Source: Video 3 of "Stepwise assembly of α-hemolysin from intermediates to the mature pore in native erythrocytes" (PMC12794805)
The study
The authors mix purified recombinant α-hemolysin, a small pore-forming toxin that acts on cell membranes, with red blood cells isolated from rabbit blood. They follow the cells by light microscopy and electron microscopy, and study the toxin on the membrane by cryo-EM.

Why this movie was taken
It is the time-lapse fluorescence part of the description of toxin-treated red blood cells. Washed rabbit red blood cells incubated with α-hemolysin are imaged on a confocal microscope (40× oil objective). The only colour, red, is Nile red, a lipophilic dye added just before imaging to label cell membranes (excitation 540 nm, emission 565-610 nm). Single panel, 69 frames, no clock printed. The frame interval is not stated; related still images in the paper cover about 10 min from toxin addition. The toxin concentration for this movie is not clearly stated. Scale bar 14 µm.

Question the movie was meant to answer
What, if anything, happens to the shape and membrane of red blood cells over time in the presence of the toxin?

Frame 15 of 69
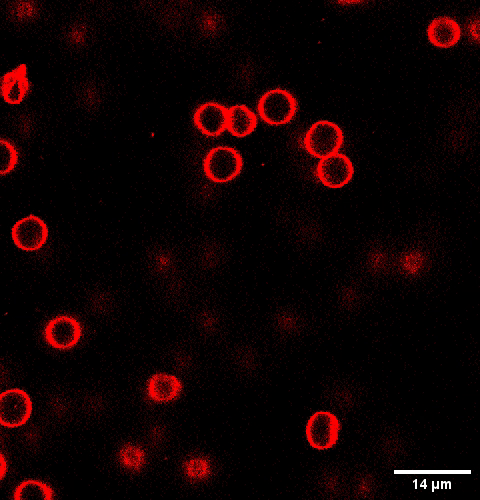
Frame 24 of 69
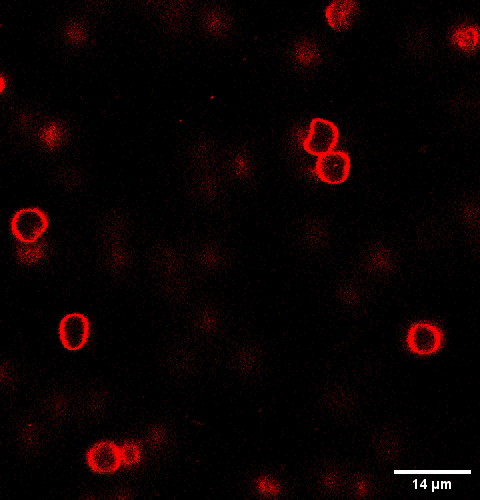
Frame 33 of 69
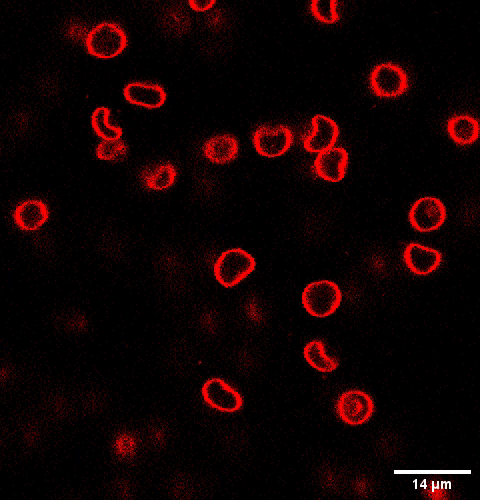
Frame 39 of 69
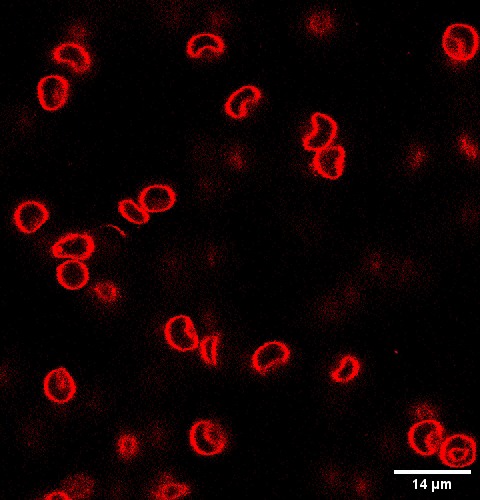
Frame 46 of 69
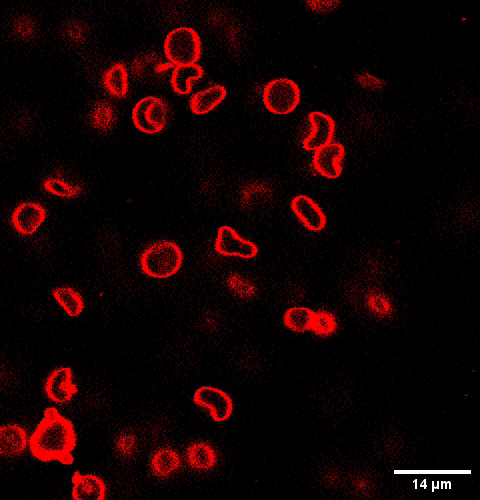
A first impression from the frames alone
Toxin-treated red cells lose volume inside a membrane envelope of constant length and cup inward instead of swelling and bursting. Seen: smooth circles become kidney shapes and crescents. My earlier measurements put the enclosed section of each pair cell at about half its round value, while the contour stays near 20 and 19 µm. No resident outline opens or disappears. Known: a pore that passes ions but retains haemoglobin should cause colloid-osmotic swelling, which tightens a membrane. Inference: after an initially round, probably swollen state, net solute is lost. This could be calcium-activated potassium efflux, or haemoglobin leakage followed by ghost collapse. An inward bias from leaflet imbalance or altered skeleton tension is also needed to give cups rather than spikes.

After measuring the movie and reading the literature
Round red cells slowly deflate into cups
In red blood cells mixed with a bacterial pore-forming toxin, 2 of the 3 cells that stayed in place began nearly round, lost almost half of their cross-section and dented inwards while their outline shortened by only 4 to 8 percent, but the movie cannot show whether they had already leaked their haemoglobin or whether the toxin is the cause.

What cannot be tested comes first: the movie has no haemoglobin signal, no 3D stack and no toxin-free time-lapse. It therefore cannot say whether the cells burst, or whether the toxin causes the change.

A red cell has a fixed amount of membrane, so shape tells how full it is: a sphere is as full as possible, a disc or cup is partly empty. In frames 1-15 only 3 of 120 in-focus cell-views are clearly non-circular; in frames 63-69 it is 94 of 119. These are not followed cells.

Three cells stay in place. In 2 of 3, the touching pair, cross-section falls to 0.52 and 0.56 while outline keeps 96% and 92% of its length. A sphere sliding out of focus would lose outline too, so volume loss is the simplest reading. Treating each as a body of revolution gives 35-38% less volume and 3-13% less surface, an estimate. Loss starts near frames 11-16, dents follow near frames 20 and 30, and loss is gradual. The third resident speaks against a general rule: its outline shrinks as well.

The paper's bright-field movies show none of this (0 of 3). In Videos 5 and 6 the central cell becomes rounder, and neighbours fade while staying round. I therefore tested reversed playback. Drifting cells are squashed by the scanning beam as expected for forward play and the pair is not, though one crude mask of the third resident disagrees; the figure's time labels also say forward.

'Instead of swelling and bursting' is not supported. The cells are near-spherical in frame 1, so swelling may have come before recording, and a ghost keeps a continuous outline. The authors call the 10 min state 'mostly lysed'. Relaxation of swollen, leaky cells or ghosts is my leading account, at about 40%. The nearest paper opened swells cells to about 160 fL and ends with 75 fL ghosts, but within about a second. A bath, dye or preparation effect stays close behind: toxin-free cells are also round in Fig. 4B and in EM, and both pair cells change together. Calcium-driven potassium loss is less likely: in E. coli HlyA it precedes swelling, and the buffer lists no calcium.

The paper shows the same field becoming crescents and calls it distortion. What remains new is a measurement in two cells, with an unknown cause.

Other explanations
1. Bath, dye or preparation effect (about 30-35%). For: toxin-free cells already look round, the change is population-wide and gradual, and no toxin-free time-lapse exists. Against: Fig. 4B cells after 15 min at 37 °C without toxin are mostly round, one indented, not mostly crescents, but few are shown; Fig. S1E control is a disc with central pallor, one cell.
2. Calcium-activated KCl efflux without haemolysis (about 15%). For: known for E. coli HlyA. Against: there shrinkage precedes swelling; the listed PBS has no added calcium. Untested here.
3. Tilt or focus alone: about 5-10% for the pair, because off-centre slices of a sphere lose contour with area; not excluded for the third resident.
4. Movie reversed (about 5%); reversed it would match Videos 5-6. Tested: drifting cells move up and left by about 40-100 px per step and are compressed in y (ratio 0.915 +/- 0.005, 74 cell-views, skew -0.024) while the 2 stuck pair cells give 1.04. That fits forward play if scanning is top to bottom. The drift matches rest on 2-6 cells per step. Against this test: the third resident gave 0.851 with the same mask in frames 14-39, although the watershed mask gives about 1.0 for it until frame 58, so neighbours merging into the simple mask are likely. Fig. 1F order independently supports forward play.
5. Raster distortion: about 8% in drifting cells; too small for crescents and absent from the pair.

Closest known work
Nearest, opened: PMC10097772. Electroporated red cells shrink, swell to a sphere of about 160 fL, expel about 55% of cytosol and become ghosts of about 75 fL. Same: sphere, then a smaller cell. Differs: about 1 s jet, electroporation; no slow inward cupping in the passages read. Left as new: only a slow cupping with near-constant contour in 2 cells under alpha-hemolysin, with cause unknown.
PMC3705273, opened: HlyA shrinks human cells through KCa3.1/TMEM16A before swelling and lysis; opposite order, other toxin.
PMC8778525, opened: HlyA swelling coupled to haemolysis; population assays.
PMC5666378, opened: same toxin and rabbit cells, haemolysis read-out; no single-cell shapes in passages read.
Abstract only: PMC7339222 (epsilon toxin shrinks then swells cells), PMC11854928 (saponin shape sequence), PMC5571175 (melittin, shape and haemoglobin leak).

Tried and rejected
Tilt/focus for the pair: rejected by contour against area. Reversed playback: made unlikely by scan distortion and Fig. 1F order, conditional on scan direction and with one discordant mask value for the third resident. Third resident as support: rejected, contour shrinks too. Haemoglobin loss from lumen signal: not usable, no Hb channel; lumen signal rises late as the lumen narrows. Dye uptake: membrane display near saturation. Video 6 sphere darkness: clipped to 0 until about frame 1200, only the late fading is usable. Video 5 outline areas: segmentation failed at frame 1 and the focus changes, so no volume claim. Smoothing choice: no effect.

